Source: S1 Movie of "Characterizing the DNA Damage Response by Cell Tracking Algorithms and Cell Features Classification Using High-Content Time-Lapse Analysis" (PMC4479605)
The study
The authors film living non-malignant human mammary epithelial cells (MCF10A) expressing the DNA repair protein 53BP1-mCherry and histone H2B-GFP, before and after X-rays of different doses, and use automated cell tracking and image analysis to follow 53BP1 foci.

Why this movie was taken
It is the first of three example cells given the low dose, 10 cGy (0.1 Gy), delivered on the microscope. It is a single greyscale panel cropped on one nucleus, which was centred and elastically registered to remove its own movement. The signal is presumably 53BP1-mCherry (channel not stated); compact bright spots in this channel are called foci. Images are maximum projections of z-stacks (20X objective, 1.25 µm steps). There are 46 frames: 1-4 before irradiation, 15 min apart; 5-13 after it, 5 min apart, with frame 13 at 45 min; 14-46 at 15 min intervals, ending 9 h after. No clock or scale bar is visible in the two frames seen; movie scale is uncertain.

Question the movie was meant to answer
How are 53BP1 foci distributed in this nucleus over time, before and after a low X-ray dose?

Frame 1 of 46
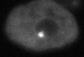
This nucleus belongs to a living MCF10A mammary epithelial cell, and the signal, presumably 53BP1-mCherry, shows where a repair scaffold sits on chromatin. In other work, 53BP1 moves freely through the nucleoplasm until a double-strand break triggers ATM, which phosphorylates H2AX. The ubiquitin ligases RNF8 and RNF168 then mark the flanking nucleosomes, and 53BP1 docks there, limiting end resection and favouring end joining. Many copies collecting around one lesion make a focus, which usually disperses after repair. The experiment will ask how a 10 cGy dose, expected to cause only a few breaks per nucleus, changes this distribution.

Before irradiation, most 53BP1 is unbound, giving a fairly even haze through the nucleoplasm. It is depleted from a large rounded region that is most likely a nucleolus. The cell already carries one large, intense focus at that region's border, so it is not starting from zero damage signalling. The focus may be a 53BP1 nuclear body, which in other cells shields under-replicated DNA inherited by G1 daughters, or a persistent spontaneous break; one frame cannot separate these. Its position suggests perinucleolar chromatin, but the projection could superimpose structures at different depths. Other specks barely exceed the haze, so this focus is the baseline against which any radiation-induced foci must be judged.

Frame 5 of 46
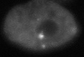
About 5 min after 10 cGy, 53BP1 has probably begun to collect at new damage sites: a small, distinct focus sits between the old focus and the nuclear edge, a diffuse patch brightens at the far nuclear tip, and a weak speck lies beside the nucleolus away from the old focus. This is fast but plausible: in HeLa cells 53BP1 starts docking 1-3 min after irradiation and builds up over several more (PMC3408406). Roughly 25-40 breaks per Gy would give only 2-4 here.

Radiation is not proven for the brightest one. A barely visible speck lay near that place in the last frame before the dose, and two companion cells given the same dose also show new foci in that frame. The baseline was not quiet either. About 45 min before the dose, a cloud of 53BP1 wider than the old focus and about half again as bright as the haze appeared between that focus and the nuclear edge. It thinned to a ring by the next frame, then vanished, as loosely decorated chromatin or a focus passing out of depth would. The old focus persists but has dimmed since before the dose. The nuclear edge softened in the last baseline frame, so defocus may explain part of this.

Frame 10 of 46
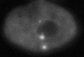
Over the 25 minutes to about 30 min after the dose, 53BP1 accumulated strongly at the site near the nuclear edge. About four-fifths of this gain came by 15 min, after which the focus kept filling more slowly, and it is now about as bright as the old one. This sustained growth strengthens the case for a real break, probably reflecting H2AX phosphorylation and ubiquitin marks spreading along flanking chromatin and opening more docking sites. The focus stretched temporarily, but the old focus lengthened in the same direction, so nuclear movement or registration is likelier than a second break.

The weak perinucleolar speck persists, suggesting a real, slowly loading site. The diffuse patch at the far nuclear tip condensed into a modest focus by 15-20 min, then nearly vanished. Rapid repair could release 53BP1 this way, but moving out of focus remains possible.

The old focus has lost about a third of the 53BP1 it held before the dose, although the nuclear edge is sharper than it was just before irradiation. Defocus is therefore not enough to explain it. The unbound haze is no dimmer, so the new sites have not drained the free pool; local release or reshaping in depth are both possible.

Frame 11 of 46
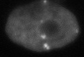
About 35 min after the dose, 53BP1 occupies more distinct sites than the single rising focus suggested. The strong focus near the nuclear edge now resolves into a bright body and a smaller partner. The old focus and the perinucleolar speck show no matching double, so my earlier preference for movement over a second break looks weaker here. Two nearby lesions, or one damaged domain opening into subdomains, would both fit.

A clear focus also appears at the opposite nuclear margin, and a modest one is back at the far tip. That return argues against rapid repair having ended the earlier tip signal, if it is the same site. The margin focus sits right on the faint outline and the crop edge, and spots also appeared outside this nucleus before the dose, so it could belong to a neighbour. Fresh docking within 5 min is possible, but the nuclear outline sharpened, so focus or position may have revealed existing foci.

The old focus is dimmer and more irregular, with about half its pre-dose 53BP1, in a frame that is sharper rather than softer. Reorganisation, tilt or real release would fit; one interval cannot establish dissolution.

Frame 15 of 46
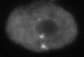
Between about 35 and 75 min after the dose, the edge site reaches its fullest 53BP1 load, at about 45 min, and then begins to empty. Its pair stays double to 45 min, is one irregular body at 60 min, and is now a dimmer wedge with a faint tail where the partner was. Repair of the partner lesion would explain this, with 53BP1 released as its chromatin marks are erased; merging of two nearby domains, or their overlap after nuclear tilt, would fit too. The far-tip focus weakens in steps from about 40 min and is now barely above the haze.

The old focus remains compact and sharp, arguing against general defocus, but it has not regained its earlier load and holds somewhat less than half of what it had before the dose. Its loss ran alongside the edge site's rise while the haze did not fall, so competition for a limited upstream factor is only a guess, and partial resolution fits equally.

The perinucleolar speck persists but has weakened. The opposite-margin focus slid into the crop edge before almost disappearing, so its loss cannot be counted as repair.

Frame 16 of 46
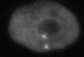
By about 90 min after the dose, 53BP1 still holds the two main sites, but the one near the nuclear edge has probably kept losing protein. That focus is smaller and dimmer, and the faint tail marking its former partner has almost gone. Continued fading favours release from the partner site over two domains simply merging, since a merger should have kept or raised the remaining body's brightness. In other cells, 53BP1 leaves as a break is rejoined and the ubiquitin and H2AX marks around it are removed, often over an hour or more, so the timing fits.

The evidence is modest: the old focus also dims slightly and the perinucleolar speck is barely visible, so a small focus change could contribute to all three. The old focus nonetheless keeps its compact core beside the nucleolus, as a nuclear body or slowly repaired lesion would. The far-tip focus is no longer distinguishable from unbound 53BP1, extending its earlier decline.

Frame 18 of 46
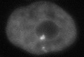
Between about 90 and 120 min after the dose, 53BP1 continues to leave the damaged chromatin near the nuclear edge while the old perinucleolar focus holds or gains protein. The edge focus narrows to a dim streak by 105 min, then to a small spot with a faint extension toward the envelope. Its loss while the old focus brightens and the nucleolar rim looks crisper makes general defocus an unlikely cause and strengthens the case for repair, with docking marks being removed. The surviving extension means my last note was too quick to treat the partner as nearly gone: both parts of this domain may be shrinking together.

The old focus enlarges as a lobe, faint at 90 min, brightens on its nucleolar side. More 53BP1 may be docking there, or nuclear tilt may be exposing an irregular body; either way, this site is not resolving on the edge site's schedule. The weak perinucleolar speck is no longer distinct, possibly through repair or a depth change.

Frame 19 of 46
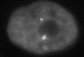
Between about 120 and 135 min after the dose, 53BP1 has become concentrated at a compact focus on the nucleolar border away from the old focus, where only a faint brightening was visible before. This is late for first docking at a break made by the X-rays. Delayed signalling in compact perinucleolar chromatin or a new spontaneous break could explain it. It may also be the weak perinucleolar speck regaining protein, so that speck's fading should not be read as repair. The nucleolar outline also shifted and blurred, so a depth change may have exposed an existing focus; persistence would favour real accumulation.

The site near the nuclear edge loses its compact spot and becomes a dim, oblique smear, consistent with continuing 53BP1 release, although blur could contribute. The old focus stays bright but narrows into a wedge pointing toward the nucleolus. That favours reshaping or tilt over continued growth, and it still shows no resolution.

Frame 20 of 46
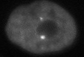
By about 150 min after the dose, 53BP1 has almost gone from the chromatin near the nuclear edge, while the old perinucleolar focus has regained part of its load, to about two-thirds of its pre-dose amount. The oblique smear has shrunk to a small spot barely above the unbound haze. The old focus meanwhile is brighter, so general defocus does not explain the loss. This fits a break that is largely rejoined, with its docking marks being erased, though repair itself is not visible here.

The old focus loses its wedge and becomes a smooth, round body. Such a fast change in shape without loss of brightness points to tilt or local chromatin movement rather than dissolution, and a compact round form suits a nuclear body, although a persistent lesion is not excluded.

The focus on the opposite nucleolar border persists for a second frame, giving modest support to real 53BP1 accumulation. It is drawn out away from the nucleolus, so it looks no brighter at its peak, but its total signal has risen by about a fifth; the site may still be loading.

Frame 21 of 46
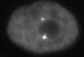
By about 165 min after the dose, 53BP1 has cleared from the damaged chromatin near the nuclear edge: its last small spot can no longer be told from the unbound haze. The two perinucleolar foci stay bright, so defocus is an unlikely cause, and a dose-induced break rejoined within about two to three hours remains the best reading, although the movie shows protein release, not rejoining itself.

The focus on the opposite nucleolar border persists for a third frame and is now rounder and slightly brighter. That supports real, sustained 53BP1 docking there, whether at a late-signalling or a new lesion, and makes a passing depth effect less likely.

The old focus keeps its bright core but again shows a thin projection into the nucleolar border, on the side where the lobe and wedge appeared. My last note leaned too much on its round form: a small attached domain, probably hidden or exposed by tilt, now seems likelier than a simple sphere.

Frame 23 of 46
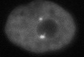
Between about 165 and 195 min after the dose, 53BP1 stays confined to the two perinucleolar foci. The chromatin near the nuclear edge remains clear for two more frames, so release there looks lasting rather than a brief loss of focus.

The old focus is reshaping rather than losing protein. It leans toward the nucleolus at 180 min, then broadens along the nucleolar border by 195 min, with a dimmer peak but an almost unchanged total signal. Its thin projection into the nucleolar region merges with the core, then separates again on the same side, supporting a real attached domain. This may be a strand of perinucleolar chromatin, or nucleolar DNA drawn to the border, as happens with persistent ribosomal DNA breaks in other cells (PMC7515731); tilt could still produce much of the shape change.

The opposite focus also keeps its total signal across these frames. Having gained through 165 min, it now appears to have filled to a steady level, which further supports sustained docking and gives no sign of repair.

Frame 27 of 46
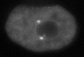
Between about 195 and 255 min after the dose, 53BP1 stays docked at the same two perinucleolar sites, with no distinct new foci and no return near the nuclear edge. Protein release there has therefore lasted about 90 min, as expected if that break was rejoined.

The old focus's attached domain brightens into an L shape at 210 min and a bright wedge by 225 min, then fades abruptly to a weak spot beside a smaller, compact core. The nuclear margin flattens and indents over those same last frames, so deformation or tilt may have rearranged or hidden part of the focus. Some 53BP1 may also have left, but this is not yet clear resolution. The broadening seen at 195 min was evidently temporary.

The opposite focus stretches, then rounds up without sustained loss, so its earlier dimming was not the start of repair. Now visible for two hours, it probably marks a persistent lesion, although its origin remains unknown.

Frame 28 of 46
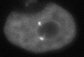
About 270 min after the dose, the nucleus is being deformed while 53BP1 stays docked at both perinucleolar sites. The flattening seen earlier has become a deep, smooth notch on the side of the later-appearing focus. This flank had already looked thin and dim during the first two hours after the dose, so it may be a weak or repeatedly pressed part of the nucleus. A faint signal with its own small speck now lies just beyond the notch, probably a neighbouring nucleus, so crowding by that cell may be pushing in the flexible lamina. Cytoskeletal force within this cell could do the same.

The whole nucleus is brighter in this frame, haze included, by more than a tenth, so a thicker or better-focused nucleus explains most of the apparent brightening of the foci. Relative to the haze, the later focus is steady and the old one has not regained what it lost at 240 min, although its core broadens. The old focus's attached domain is only a faint wisp, so some 53BP1 may have left it or it may be hidden. In other cells, severe squeezing can rupture the envelope or damage DNA, but here no new focus lines the notch and no 53BP1 visibly spills out.

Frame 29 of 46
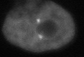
About 285 min after the dose, the notch is no longer empty. A hazy signal, dimmer than this nucleus, now fills it and extends to the crop edge, while the brighter nucleoplasm has drawn back toward the nearby perinucleolar focus. This fits a neighbouring nucleus moving in against or partly over this one, supporting the crowding suggested earlier. The neighbour's speck is no longer distinct, however, and the filled outline is nearly smooth, so this nucleus may instead be spreading a thin part of itself back into the notch. The faint border between the regions does not separate these possibilities.

53BP1 keeps both perinucleolar sites, and no distinct focus appears along the deformed side, so there is still no sign of squeezing-induced breaks. The foci's peaks drop back together with the nuclear haze, but measured against that haze neither site loses 53BP1: the old focus holds the same total in a softer shape and the later one, if anything, has gained. The old focus's attached wisp is no longer distinct.

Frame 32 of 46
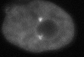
Between about 285 and 330 min after the dose, the nucleus seems to be recovering from its deformation while the later perinucleolar site takes on more 53BP1. The dim region in the former notch brightens stepwise until it nearly matches the adjoining nucleoplasm, and the border between them largely fades. This favours nucleoplasm and chromatin refilling a flattened part of this nucleus, so my earlier preference for a neighbouring nucleus now looks weaker. A dim band from a shallow dip in the outline toward the later focus could still be a residual fold or the edge of an overlapping nucleus.

The old focus opens into a V by 300 min and keeps two short arms, one along the nucleolar border and one toward the nucleolus. The attached domain was therefore probably hidden rather than lost.

The later focus now carries about a fifth more 53BP1 than at 285 min, the highest load it has shown. More than three hours after it brightened, this site is still filling rather than resolving. Because it lies nearest the deformed side, a thicker nucleus there could add to the gain, but its background has been allowed for. No distinct new focus appears in the re-expanded region, so lasting damage from the deformation is still not evident.

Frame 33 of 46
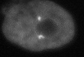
By about 345 min after the dose, the old focus's attached domain is joined to its core as one bent, 53BP1-loaded strip at the nucleolar border. The two short arms that opened toward the nucleolus 15 min ago are replaced by a brighter, continuous arch, with its bend toward the nucleolus and its ends pointing away. This supports a flexible stretch of decorated chromatin being folded or turned, rather than a compact nuclear body simply losing protein. The gain in brightness could come from fresh docking, but the strip lying flatter in the image would also explain it.

The later focus stays compact and similarly bright, becoming slightly elongated, so the old focus's gain is not just a general improvement in focus. Neither site shows resolution.

The re-expanded region stays filled, although dim patches persist near the former notch, so a residual fold or overlap remains possible. No distinct new focus appears there.

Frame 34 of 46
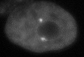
About 360 min after the dose, 53BP1 remains docked at both perinucleolar sites, but the old focus's bent strip has closed up. Its arch is now a compact core with a short, dimmer tail along the nucleolar border, and the gap under the bend is mostly filled. The core and tail occupy much the same place as the former arms, so the decorated chromatin has probably folded or turned again. The tail's loss of brightness could include some release, but the later focus also dims slightly as it rounds up, so this is weak evidence for repair.

The region of the former notch dims again, and a separate faint haze reappears beyond it, across a darker gap. Its recovery was therefore less settled than my earlier notes implied: a neighbouring nucleus shifting over or against this one regains some weight, although renewed thinning of this nucleus also fits. No distinct new focus marks the deformed side.

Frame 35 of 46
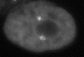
About 375 min after the dose, 53BP1 stays docked at both perinucleolar sites, and the old focus's decorated chromatin reopens after its brief closure. Its dim tail has become a second, smaller lobe beside the core, with a slight gap between them. In other cells, irregular 53BP1 foci change shape continually while compact ones stay still (PMC12461648), and the two sites here show much that contrast. Reopening did not restore the signal the strip had at 345 min, however, so the hint of some release from the old site stands, though the change is small. The later focus stays compact and holds its load.

A bright, compact spot now appears at the crop edge within the haze beyond the former notch, outside this nucleus. It looks like a neighbouring nucleus's own 53BP1 focus, strengthening the case for a neighbour and for crowding as the cause of the deformation, though contact or force is not visible. The former notch region remains dim but gains no distinct focus. A faint speck toward the opposite nuclear margin barely exceeds the unbound haze, too weak to count as new damage.

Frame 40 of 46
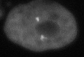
Between about 375 and 450 min after the dose, this nucleus fills out again as its neighbour apparently moves away, while 53BP1 stays docked at both perinucleolar sites. The neighbour's bright focus travels along the crop edge and is lost from view by 420 min, leaving a dim haze across a dark gap. Over the same period, the former notch brightens toward the level of adjoining nucleoplasm and its outline becomes rounded. This sequence supports crowding and elastic recovery of the lamina and chromatin, although the nucleus could also have re-expanded through its own cytoskeletal changes. No lasting focus forms on the deformed side.

The old focus passes from an arch to separate lobes, a three-armed form, then a core with a weak side arm. Repeated refolding or turning of one decorated chromatin domain explains these shapes better than stepwise release. Beneath the reshaping, its total signal has drifted down and is now about a fifth below its 345 min level, so slow loss is likely as well. The later focus lengthens toward the nucleolus and is slightly weaker than at its fullest. Both lesions persist, so neither has resolved, and the faint speck near the opposite margin did not become a stable focus.

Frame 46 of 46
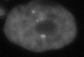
Between about 450 and 540 min after the dose, the later perinucleolar domain breaks up after roughly six hours of holding 53BP1. Its focus stays compact to 495 min, though a faint glow already lies beside it from about 480 min, and it stretches along the nucleolar border at 510 min. By 525 min it is two weak specks beside a diffuse patch. The compact core loses much of its signal, but the wider area around it keeps nearly the same total. The decorated chromatin has therefore probably opened or spread out more than it has released 53BP1, since freed protein should disperse within seconds; a move to another depth could look similar.

At 540 min a small focus appears farther toward the envelope, where 525 min showed only a faint streak. It could be a displaced fragment or a new lesion; one frame cannot decide.

The old focus weakens over 495-525 min, when the nuclear outline is still sharp, and only partly recovers by 540 min. It ends with well under half of its pre-dose 53BP1, partly emptied but not resolved. The movie therefore ends with its pre-irradiation site persisting, while the best candidate dose-induced site, near the nuclear edge, remains clear of 53BP1.

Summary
In other cells, 53BP1 binds ubiquitin and H2AX-linked marks around a double-strand break, forming a focus that disperses once those marks are removed. This MCF10A nucleus already held one intense focus at its nucleolar border before 10 cGy, and a diffuse 53BP1 cloud came and went nearby before the dose. By 5 min after it, a small focus was rising near the nuclear edge. It gained most of its signal by 15 min, peaked as a double at about 45 min, then emptied and was gone by about 165 min, as release after repair would predict. A tip focus came and went by about 90 min. A weak speck on the opposite nucleolar border, visible from about 5 min, became a strong focus at 135 min, was fullest near 330 min, then spread out at 525-540 min. The old focus fell to less than half its pre-dose load by 75 min, regained about two-thirds by 150 min, and declined again to well under half by the end, refolding throughout but never disappearing. Between about 255 and 450 min the nucleus was indented and refilled, probably crowded by a neighbour, without a lasting focus on that side.

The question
Partly answered. Before irradiation (frames 1-4), 53BP1 was one perinucleolar focus over a mostly even haze, with a passing diffuse patch (frames 2-3). After it, foci were few and scattered: the nuclear edge (frames 5-20), the tip (diffuse from 5, a focus roughly 7-15), the opposite margin (11-13, possibly a neighbour's) and the opposite nucleolar border (faint early, strong from 19). From frame 21 to about 44, mainly two perinucleolar foci remained; frame 46 shows the old focus, fragments of the later one and a small new spot. The edge focus best fits a radiation-induced break, but a faint speck lay nearby before the dose, and both companion cells given 10 cGy also show new foci in the last pre-dose frame. Before its 4 Gy dose, another companion cell gained a focus lasting over four hours while another faded over several hours. Projection, tilt and focus changes make exact counts uncertain, so this nucleus alone cannot separate induced from spontaneous foci.

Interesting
1. Slow loading beside the nucleolus. The later focus grew at 135 min where a faint speck already sat in frame 16, so it is probably one site gaining 53BP1 late. Compact perinucleolar chromatin might delay signalling, but spontaneous foci can also arise and last for hours. Confidence is moderate for the same site, low for the cause. Test: co-image a heterochromatin or nucleolar marker with γH2AX, with sham-irradiated cells.

2. An old focus that changes load and shape. It lost 53BP1 as the edge site filled and regained some as that site emptied, although the free haze did not fall; coincidence, or competition for an upstream factor, are both guesses. Its core and attached domain repeatedly opened and closed, suggesting a flexible decorated chromatin strip, perhaps ribosomal DNA. Confidence is moderate for load and substructure, low for cause and identity. Test: follow old and new foci together in many cells in three dimensions, with rDNA FISH and cyclin A staining, since nuclear bodies typically mark G1.

3. Deformation without lasting new foci. The notch and recovery suggest that this nucleus tolerated squeezing, but overlap by a neighbour could mimic part of it. Confidence is low to moderate. Test: view H2B-GFP and membrane markers in three dimensions, and compress nuclei in a controlled way while following 53BP1.

